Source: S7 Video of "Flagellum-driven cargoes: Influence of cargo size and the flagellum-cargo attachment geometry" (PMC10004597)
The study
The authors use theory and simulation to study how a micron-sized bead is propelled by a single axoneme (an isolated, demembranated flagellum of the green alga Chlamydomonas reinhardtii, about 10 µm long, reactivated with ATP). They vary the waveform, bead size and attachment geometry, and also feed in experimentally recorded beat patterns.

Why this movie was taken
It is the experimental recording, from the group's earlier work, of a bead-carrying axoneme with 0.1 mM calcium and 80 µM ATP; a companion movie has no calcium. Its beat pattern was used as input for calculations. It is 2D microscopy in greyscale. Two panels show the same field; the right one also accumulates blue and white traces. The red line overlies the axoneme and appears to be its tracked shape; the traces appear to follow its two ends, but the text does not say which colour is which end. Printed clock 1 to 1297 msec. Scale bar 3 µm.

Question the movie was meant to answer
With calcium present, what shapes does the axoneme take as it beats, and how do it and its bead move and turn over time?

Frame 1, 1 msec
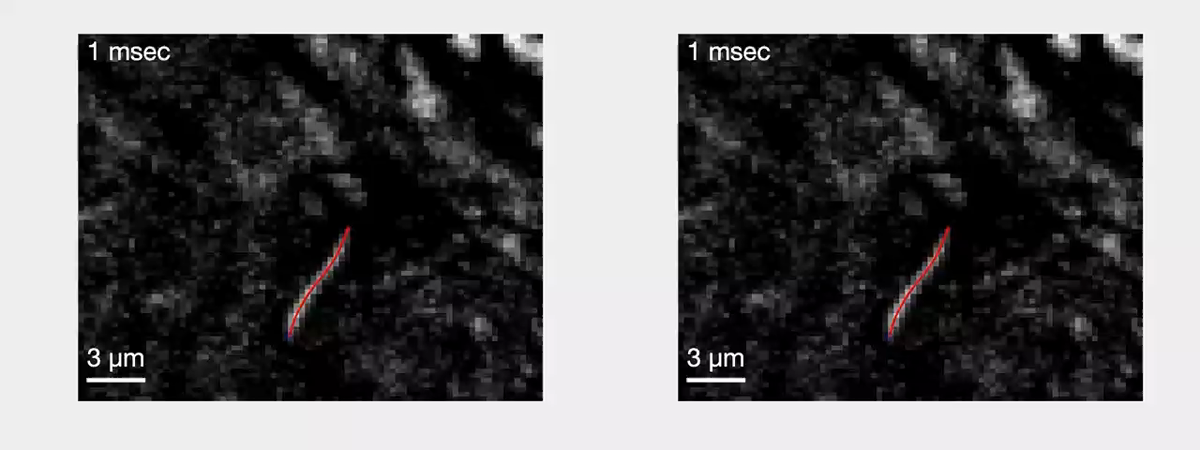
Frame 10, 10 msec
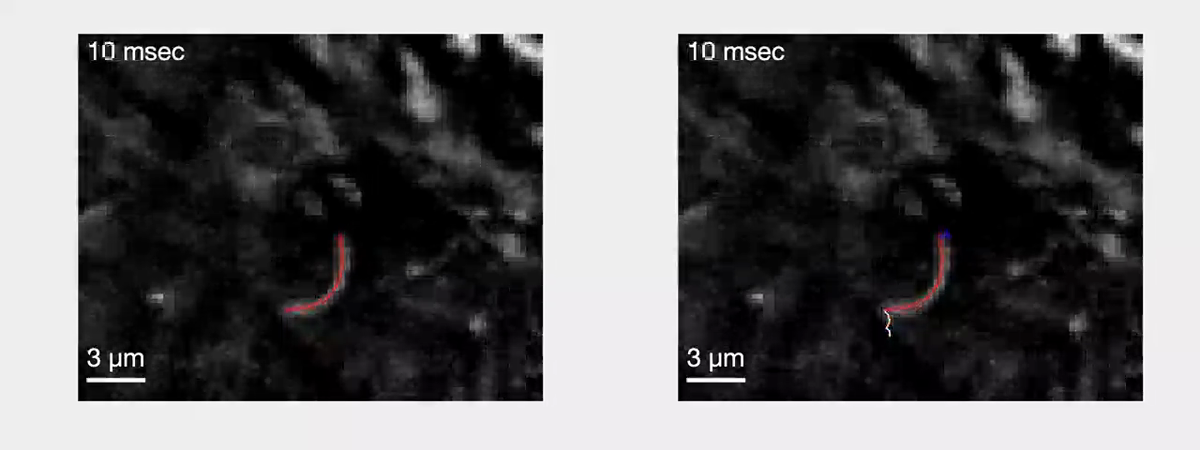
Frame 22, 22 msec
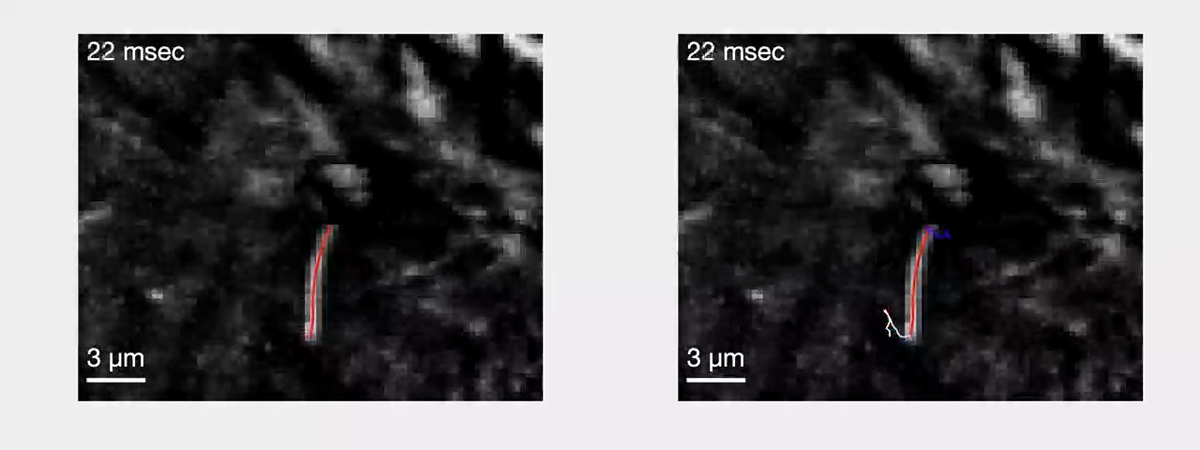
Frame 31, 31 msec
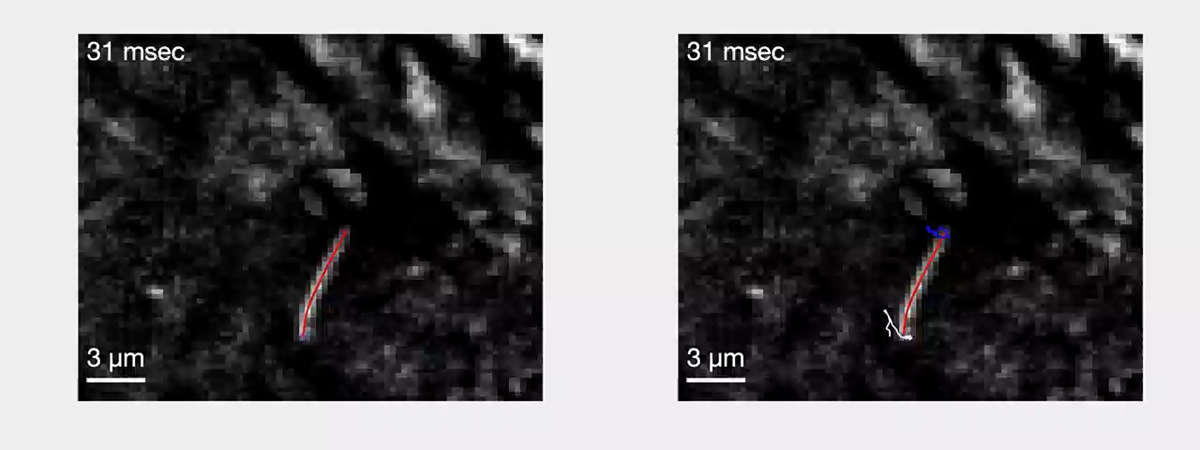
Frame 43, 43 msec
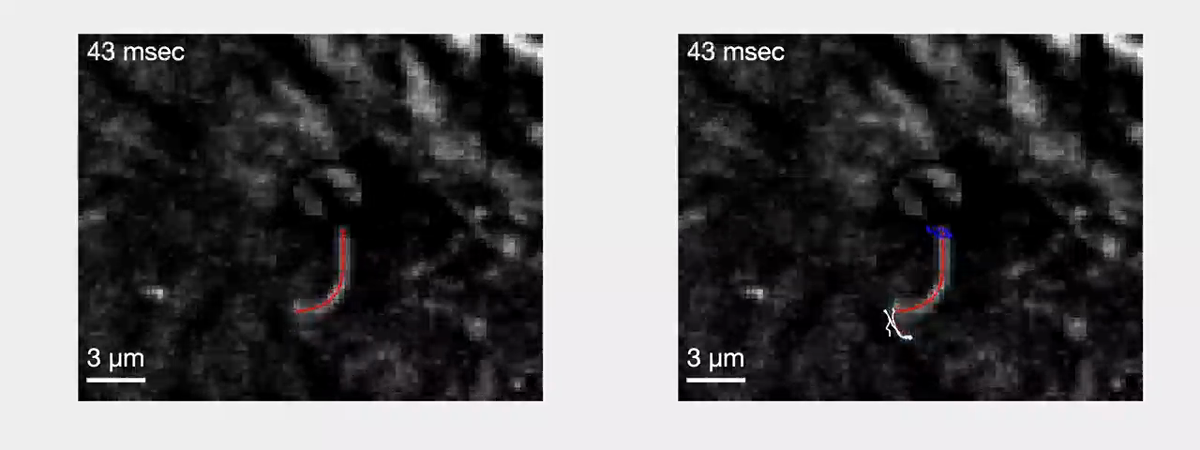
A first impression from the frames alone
The axoneme turns far more per micron travelled than its mean curvature would give. From my notes, the axis turns about 70° while the base track advances about 4 µm, or roughly 0.3 radian per µm. Beat-averaged curvature is only about 0.04 per µm. A swimmer simply following its own static arc would turn about as sharply as it is curved, so turning per distance here is several times too high. Turning is towards the concave side of the strong bend, so the sense is right but the size is not. The bead may slow travel more than rotation. Extra torque could also come from the unequal half-beats, or from the bead sitting to one side of the base, as it seems to in the early frames. These contributions may add up, and calcium lowering static curvature need not abolish turning.

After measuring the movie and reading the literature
Uneven half-beats help turn a calcium-treated axoneme
In the one recording with calcium, a bead-carrying algal axoneme turns five to six times more per micron than its average bend suggests, and a drag model fed with its tracked shapes gets most of that turning only when the two halves of each beat are allowed to differ; an off-centre bead is not required.

A bead-carrying axoneme that follows its own average bend should curve its path about as sharply as it is bent. In the single calcium recording this one turns much more. Tracing all 433 images shows the axis rotating about 74 degrees over some 31 beats while the centroid moves about 4.3 um. The time-averaged bend is only about 0.05 per um. Turning per micron is five to six times the mean curvature, whatever the scale bar. Random turning would account for about 12 degrees. That much is seen.

The cause is inferred from a model. I fed the tracked shapes into a resistive-force calculation that reproduces the paper's bead-free rotation coefficient after a 2pi rescaling. With the complete beat and a bead straight ahead, it turns 51 to 65 degrees and travels 0.63 to 0.79 body lengths; the track shows 74 +/- 12 degrees and 0.72. Mean curvature plus the main wave gives about a quarter or less of the turn. Removing the even harmonics, which make the half-beats unequal, leaves about a third; removing static curvature leaves about half; removing both leaves none. A sideways bead is not required: the body-fixed image is nearly axial and a 10-degree offset changes the total by about 4 degrees.

Several results speak against a strong claim. One of five beat clocks reverses the order. Light smoothing lowers the prediction to 41-61 degrees, and the fast first third is missed. The bead's part is unsettled: the bead-free model already turns 56 degrees, and turn per length rises by half only if the bead is large. Removals were not repeated in the frame-by-frame model, and no bead-free calcium axoneme was available.

In the one calcium-free movie measured, the model loses nearly all rotation without static curvature and keeps three quarters without even harmonics. Total rotation matches at R/L 0.05 (555 against 567 degrees), but travel does not, so the lower ratio of turning to bend measured there is uncertain. One axoneme per condition cannot show that calcium is the cause.

The paper already notes that rotation here exceeds its model (0.004 against 0.0024-0.0029) and that bead size and attachment matter. It quotes about 45 degrees, which my track does not support, and calls even harmonics a weaker contributor. Steering by second harmonics is known in human sperm, and such harmonics are known in Chlamydomonas flagella. This is a known mechanism in a new setting; the group's own waveform papers were not available to read.

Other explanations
1. Static curvature with first harmonic only: gives about a quarter or less of the turn (0.32-0.64 against 2.36-2.54 deg/beat). Likelihood 0.05.
2. Sideways bead as main torque: not needed. With C1 only and a 25 deg offset it gives 0.13 deg/beat or less, and the averaged image is nearly axial; 10 deg either way changes 65 to 61 or 70 deg. An offset hidden in depth cannot be excluded in 2D; a 90 deg offset gives 1.4 to 4.6 deg/beat (different phase clock). Likelihood 0.15 as a sizeable term.
3. Brownian or surface wander: scatter is +/-12 deg, so it cannot make 74 deg, but it can cover much of the 10-25 deg gap and the uneven rate. Likelihood 0.5 as a minor term.
4. Tilt or rolling in depth: bead appearance changes, tracked length varies 5.5-6.5 um. Minor, not excluded.
5. Scale-bar error: the ratio of turn/um to curvature/um has no length unit, so it is immune.
6. Base hidden in the halo of a 1 um bead: model 1.82 deg/beat, 56 deg in total, 1.5 sigma below the track; not excluded.

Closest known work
Nearest, PMC5680276 (opened, passages): tethered human sperm rotate by second-harmonic intensity with small mean curvature; progesterone, which evokes Ca2+ influx, enhances it. Same mechanism; differs in species, tethering and no cargo. It also notes second harmonics in reactivated Chlamydomonas flagella.
PMC10004597 (source, opened): same movie, RFT against rotation, bead size and attachment; no harmonic removal for S7, C0 treated as dominant.
PMC8323821 (opened, passages): isolated Chlamydomonas flagellar apparatus, second-harmonic peaks that temporally break mirror symmetry, static curvature ~0.24 per um; no calcium, no bead.
PMC4924999 (opened, passages): mbo2 axonemes with small static curvature (0.025 per um); no swimming-path removal test in the passages read.
Refs 14, 19 and 22 of the group did not come up in PMC searches and were not read; Ref 19 is cited for even-harmonic rotation, so priority is uncertain.
Left as new: the removal test on one calcium-treated, cargo-carrying axoneme.

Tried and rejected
First spline trace gave wild contour lengths; replaced by a projected polynomial. Phase regression before making the clock uniform inflated C0 to 0.52; replaced by a time-uniform phase. Coarse RFT with 3 ms central differences gave 13-41 deg; interpolating shapes gave 51-70 deg for the bead cases. Explaining the uneven rate by beat changes failed. Bead size could not be settled because of its halo.
In S6 the model matches total rotation at R/L 0.05 (555 against 567 deg) but gives 696 at R/L 0.1, correlates weakly step by step (0.0-0.26), and predicts 6.0 rad/L where 0.25 rad/um at 12.3 um is about 3.1, so S6 travel is not matched.

